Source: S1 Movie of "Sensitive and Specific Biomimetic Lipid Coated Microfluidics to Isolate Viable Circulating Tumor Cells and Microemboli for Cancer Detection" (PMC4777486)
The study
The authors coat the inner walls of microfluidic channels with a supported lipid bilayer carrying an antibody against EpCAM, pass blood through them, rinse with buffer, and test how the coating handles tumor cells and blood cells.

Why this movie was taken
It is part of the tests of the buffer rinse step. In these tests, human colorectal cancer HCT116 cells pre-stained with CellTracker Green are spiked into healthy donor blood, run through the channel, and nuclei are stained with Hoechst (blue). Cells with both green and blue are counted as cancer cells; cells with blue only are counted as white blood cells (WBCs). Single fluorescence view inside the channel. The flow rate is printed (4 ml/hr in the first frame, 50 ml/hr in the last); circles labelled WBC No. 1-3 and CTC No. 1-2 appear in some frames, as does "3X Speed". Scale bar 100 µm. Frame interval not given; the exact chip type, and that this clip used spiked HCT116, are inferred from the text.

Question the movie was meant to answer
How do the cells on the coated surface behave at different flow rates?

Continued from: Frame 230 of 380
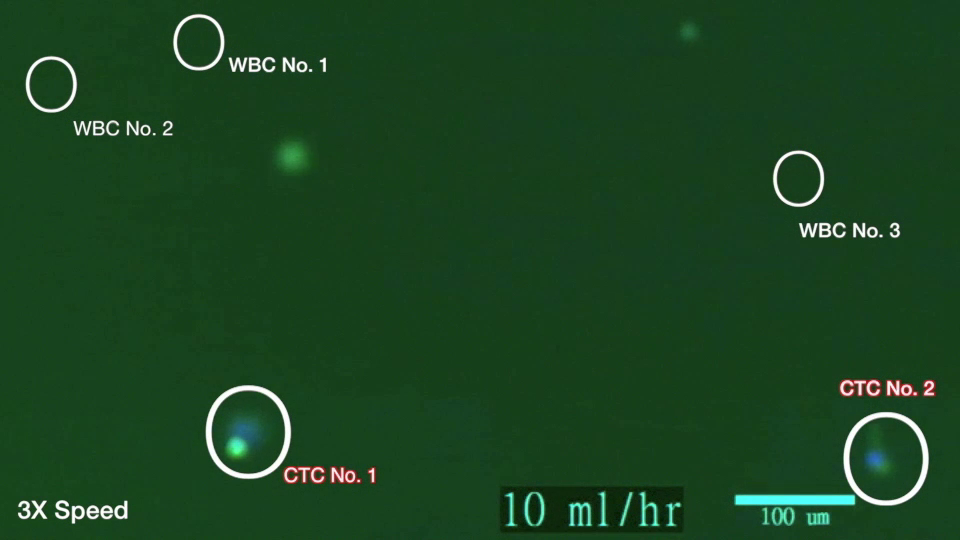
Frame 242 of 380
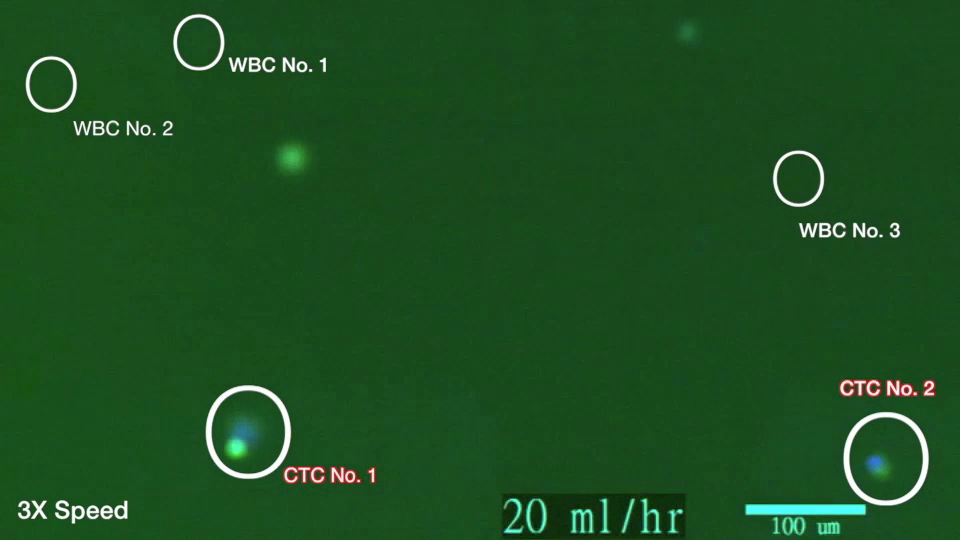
Both tumor cells are still attached as the printed flow doubles to 20 ml/hr, but they look relaxed and not more strained. CTC No. 2's nucleus and CellTracker signal sit between 3 and 4 µm upstream of where they were, back at the place they held early at 10 ml/hr, before drag pushed them. The brighter CellTracker-only body moves back too, by about 1.5 µm, and CTC No. 1's cytoplasm looks rounder. CTC No. 1's nucleus and the dimmer body shift less than 1 µm, so realignment of the view cannot explain this. The cells have sprung back, as they would if flow paused or fell between the clips; the scale bar jumps here, so some time is missing.

CTC No. 2's long downstream extension is gone, leaving a compact cell. With the load relieved, it may have been pulled back in; leukocyte tethers, for comparison, can reach about 20 µm and retract given time (PMC8230032). Tearing off is also possible. Its loss therefore does not count against drag having stretched it. Neither cell lets go, but this view does not yet show them bearing twice the earlier load.

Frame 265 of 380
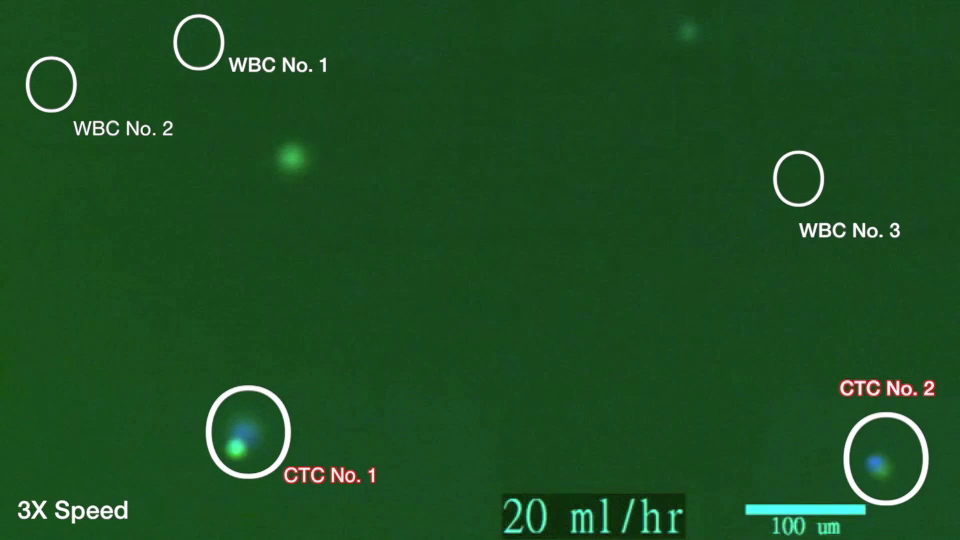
The tumor cells keep their relaxed positions with 20 ml/hr printed, and the system shows no visible change. CTC No. 2 stays within 1 µm of the place it held before 10 ml/hr pushed it, remains compact and grows no new extension. CTC No. 1 and the brighter CellTracker-only body show no lean either.

This is unexpected if wall shear is really twice that at which CTC No. 2 leaned and stretched. Either the full flow has not yet reached this part of the channel, or CTC No. 2 has lost the compliant part and now sits more firmly. The other bodies' relaxed positions favour the first. The quiet hold here is therefore weak evidence for reserve strength, although many EpCAM-antibody bonds sharing the force would also keep cells still. The CellTracker-only bodies hold as well, so strong retention is not limited to cells with a clear nucleus.

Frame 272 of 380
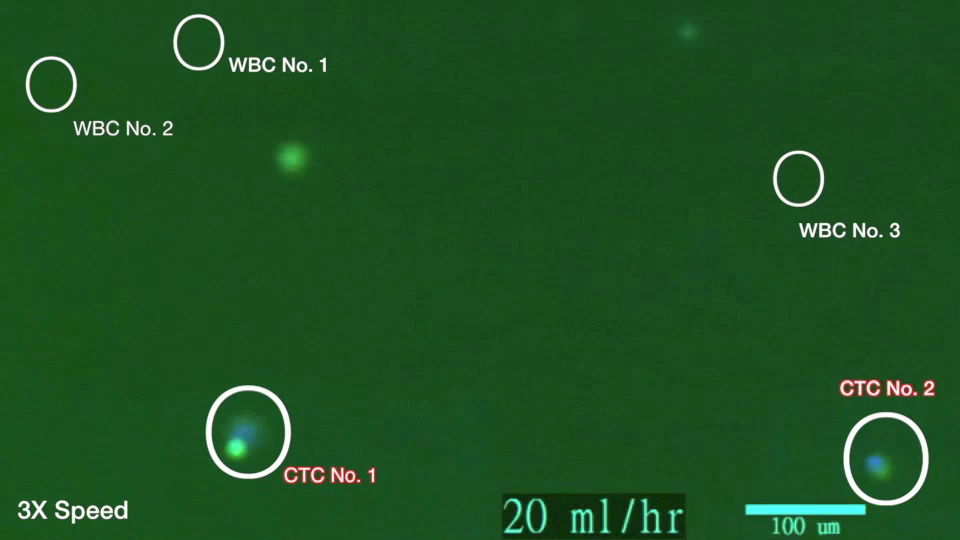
The tumor cells remain attached with 20 ml/hr printed, and the system does not visibly change over this short interval. Both double-stained cells keep their places without creep, CTC No. 2 stays compact with no renewed downstream extension, and CTC No. 1 keeps its CellTracker-rich body against it. The CellTracker-only bodies hold too, and the three leukocyte sites stay empty, with no clear Hoechst-positive cell settling from upstream.

None of the cells has yet leaned downstream as they did at 10 ml/hr, so it is still uncertain whether the printed flow is fully acting. The hold fits many EpCAM-antibody bonds, because a cell hanging on by a few bonds would be expected to slip now and then, as the leukocytes did. It adds little about strength, however, until the cells visibly bear a greater load.

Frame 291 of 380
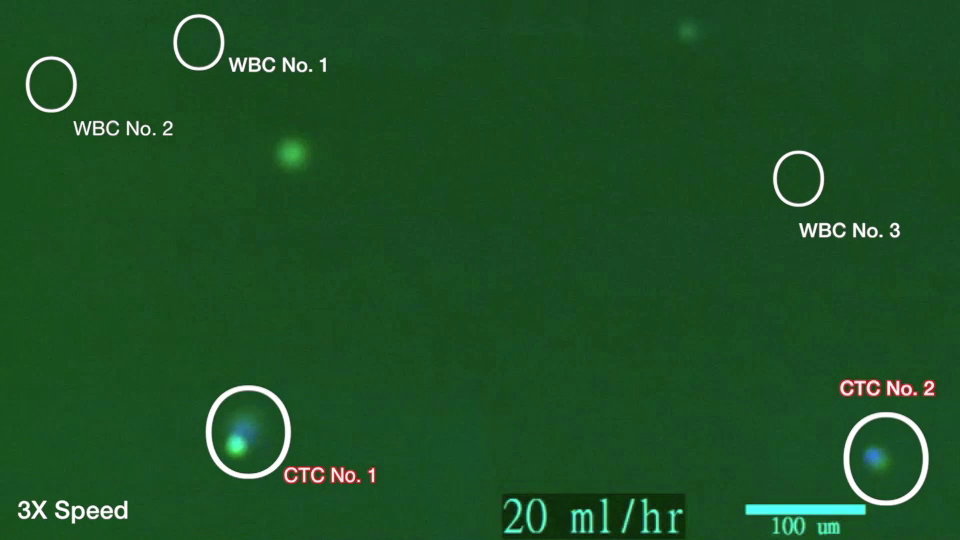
Drag now visibly loads the tumor cells at 20 ml/hr, and neither lets go. CTC No. 2 moves downstream in two abrupt steps: its nucleus goes about 2 µm, then between 2 and 3 µm more at the end, roughly 5 µm in all and less than a cell width. Its CellTracker signal moves slightly further, about 7 µm. The brighter CellTracker-only body shifts about 3 µm the same way at the same moments. CTC No. 1's compact body moves about 3 µm and its cytoplasm draws out, while its nucleus moves less.

The dimmer CellTracker-only body shifts only about 0.5 µm, so drift of the whole view does not explain this, and abrupt shared steps suggest that the load rose suddenly. The earlier quiet at this printed rate was therefore probably a period of lower flow. Cells that lean or stretch together and stay bound fit EpCAM-antibody bonds anchoring a soft body. Flexing of one channel wall under pressure could add to it, and CTC No. 2, which moves most, could also be creeping. No new long extension appears on it.

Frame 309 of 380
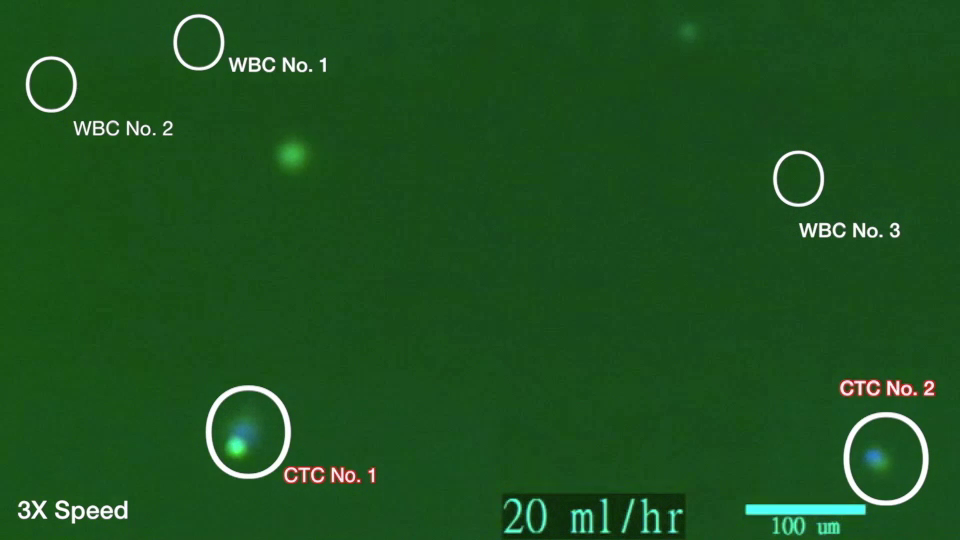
The tumor cells give back a little of their movement and then balance drag at 20 ml/hr. At the start of the interval CTC No. 2's CellTracker signal, CTC No. 1 and the brighter CellTracker-only body all return about 1-1.5 µm upstream, after which nothing moves measurably. The last push may have included a brief surge, from which the cells partly sprang back, although a shift that small could include movement of the view. CTC No. 2's nucleus stays within about 1 µm of where it ended the last interval, between 4 and 5 µm downstream of its relaxed place, so it is held there and is not running on like WBC No. 2.

CTC No. 1's faint cytoplasm stays drawn out downstream, narrower than before the push, while its nucleus keeps its place. A steady stretch under a steady load fits an anchored, deformable cell. CTC No. 1 keeps its compact body, and the CellTracker-only bodies hold as well. The hold is consistent with many EpCAM-antibody bonds sharing the load, now with visible strain on the cells.

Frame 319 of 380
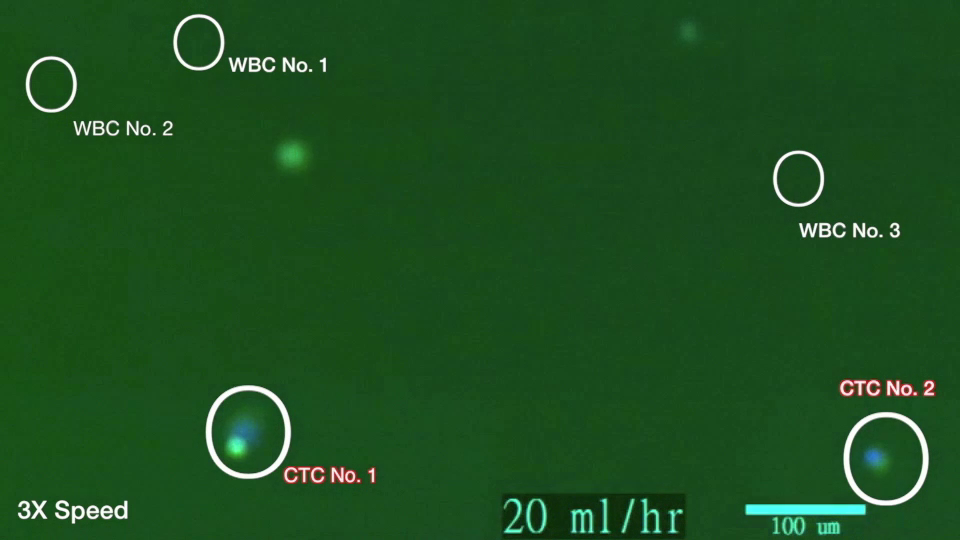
The tumor cells' adhesion still balances drag at 20 ml/hr, and the system does not visibly change over this short interval. Both double-stained cells keep their places, and CTC No. 2's nucleus stays put at the same off-centre position in its CellTracker-filled cytoplasm, still displaced downstream. A displacement that neither grows nor recovers under steady flow favours a cell leaning on its anchors over continuing creep, although WBC No. 2 also paused before it left.

CTC No. 1 keeps its compact CellTracker-rich body against it, so the contact between them is also bearing the load, and its cytoplasm stays drawn out by about as much as before. The CellTracker signal dips and recovers slightly along with the background, which points to illumination and not to dye leaking from damaged cells. Many EpCAM-antibody bonds probably share the force, but at constant shear, the hold says only that any bond loss is too slow or too well compensated to show here.

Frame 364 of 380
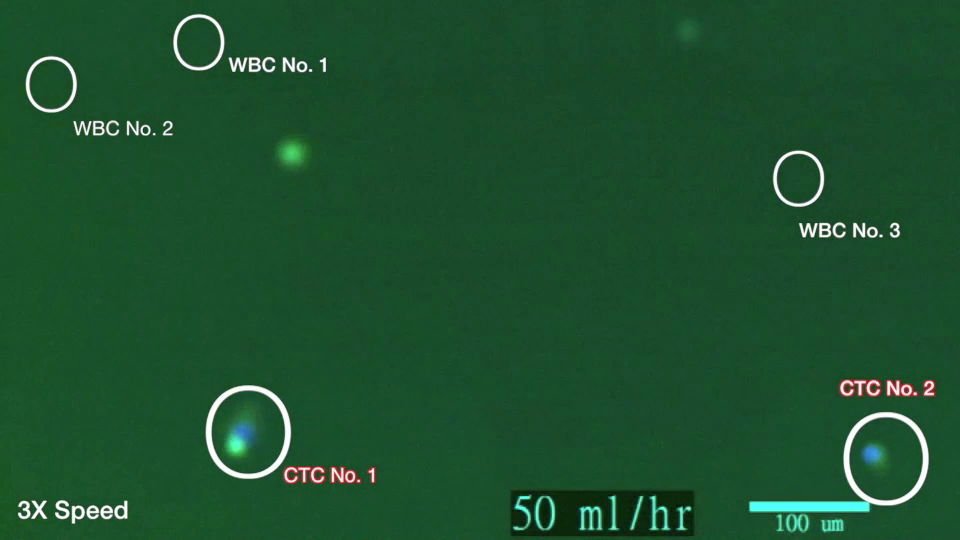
Both tumor cells withstand the steepest rise in load so far: the printed flow steps from 20 to 50 ml/hr, which should make wall shear 2.5 times greater, and about 12 times the starting value that dislodged two leukocytes. As at the previous change of clip, they first appear relaxed, with CTC No. 2 between 2 and 3 µm back upstream and CTC No. 1 slightly rounder. Most of their earlier lean and part of the stretch were therefore elastic.

Drag then takes hold later in the interval. CTC No. 2's nucleus goes about 1-2 µm downstream and then some 4-5 µm in one abrupt step, with its CellTracker signal moving a little further. The brighter CellTracker-only body and CTC No. 1's compact body shift about 3 µm in the same step. CTC No. 1's faint cytoplasm becomes clearly longer and narrower, stretching from about 24 to 28 µm along the flow, while its nucleus moves only 1-2 µm. The dimmer body moves less than 1 µm, so this is not drift of the view, although a flexing wall could contribute.

Deformation without release fits many EpCAM-antibody bonds anchoring soft cells. The CellTracker-only bodies also hold, so resistance to this shear is not itself proof of EpCAM bonding.

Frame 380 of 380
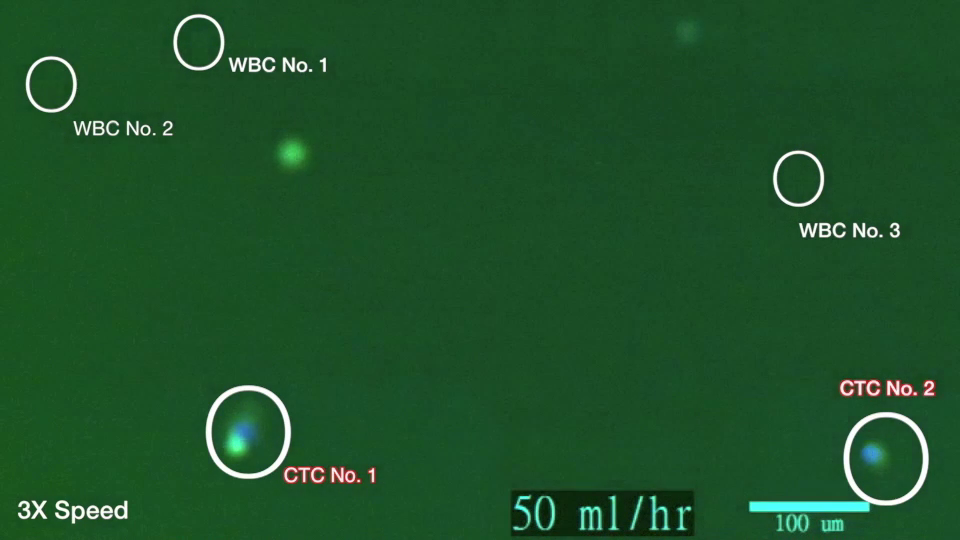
The tumor cells' adhesion balances drag at 50 ml/hr through to the end. CTC No. 2's nucleus stays within about 1-2 µm of where it was, so its last step downstream has not run on. CTC No. 1 keeps its compact body and its nucleus keeps its place, but its CellTracker-filled cytoplasm remains visibly drawn out downstream, at about 28-30 µm long, as much as or slightly more than before. The stretch is therefore real and lasting at this load, and the cell carries it without slipping.

Across the movie, drag removed all three labelled leukocytes by 10 ml/hr, while both tumor cells stayed on to 50 ml/hr, about five times that load. They were not rigid: both leaned or stretched downstream as the load rose and partly sprang back when it was relieved. This fits many EpCAM-antibody bonds sharing force, against a few nonspecific leukocyte contacts failing together. The bonds themselves are not seen, though, and without an antibody-free surface for comparison, other differences in adhesion or spreading could contribute. The CellTracker-only bodies also hold, so a rinse at this flow does not remove everything except clearly nucleated tumor cells.

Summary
Cells stay on the lipid-coated wall while their adhesion outweighs fluid drag, which rises with flow. The frame interval is unknown, so times are frame numbers.

At 4 ml/hr, leukocytes 1 and 2 crept in one direction, pausing and slipping, as expected if a few nonspecific contacts break and re-form. Each then left abruptly, WBC No. 1 near frame 53 and WBC No. 2 near frame 123. Free cells streaked past along the same heading, which identifies it as downstream. WBC No. 3 crept more slowly, shifted about 9 µm across the change of clip to 10 ml/hr (frame 132), and was swept off between frames 200 and 205.

Both tumor cells remained attached through 20 ml/hr (printed from frame 233) and 50 ml/hr (from frame 333) to the end, probably because many EpCAM-antibody bonds share the load. They were not rigid. CTC No. 2 crept about 4 µm at 4 ml/hr, then moved downstream in steps at each higher flow and returned about 3 µm upstream at the start of both the 20 and 50 ml/hr clips. It ends about 13 µm downstream of its start, roughly half of it recoverable. CTC No. 1 kept its nucleus in place while its cytoplasm stretched, most clearly at 50 ml/hr. CTC No. 1's nucleus and the dimmer CellTracker-only body hardly moved, so drift of the view does not explain these shifts.

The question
The leukocytes slip and are lost at low flow, whereas the tumor cells lean, stretch and stay attached at every flow tested. Frames 43-130 show two leukocytes leaving at 4 ml/hr, and frames 132-205 show the third yielding and disappearing at 10 ml/hr. Frames 233-380 show both tumor cells holding with 20 and 50 ml/hr printed.

The movie answers the question clearly for these five labelled cells, but only partly in general. The sample is small, flow and elapsed time rise together, and clips are joined at the flow steps. At 20 and 50 ml/hr the cells look relaxed at first and shift downstream only later (frames 275-289 and 349-356), so the printed rate may take time to act and the exact load at a given frame is uncertain. The movie does not show that EpCAM bonding causes the difference, because there is no antibody-free surface, and it does not reach the tumor cells' release limit.

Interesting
1. Leukocytes slip, pause and leave without a change in flow. This suggests chance failure of a few weak contacts, perhaps with sliding on fluid lipid. I am confident of the motion, less so of the mechanism. Tracking many cells at constant shear on fluid and gelled bilayers would test it.

2. The tumor cells deform and partly spring back. CTC No. 2 begins to taper at 4 ml/hr, and at 10 ml/hr grows a downstream CellTracker-filled extension reaching at least 34 µm from its brightest part (by frame 230), which is gone when the cell recoils at frame 233. CTC No. 1 stretches from about 24 to 28 µm after the step to 50 ml/hr. Elastic cells on firm anchors would do this; the part of CTC No. 2's shift that does not recover could be bonds moving in the lipid. Flexing of one channel wall under pressure is an alternative. Confidence is high for the shifts, moderate for elastic recoil and low for the extension's fate (retracted or torn). Stepping flow down as well as up, with wall-fixed beads, a membrane dye and labelled antibody beneath the cell, would help.

3. CellTracker-only bodies withstand 50 ml/hr. They could be tumor cells with poorly visible nuclei or EpCAM-bearing fragments, and counting double-stained cells would miss them. Retention is clear, identity uncertain. EpCAM and membrane-integrity staining with focus stacks, plus an antibody-free control, would test this.

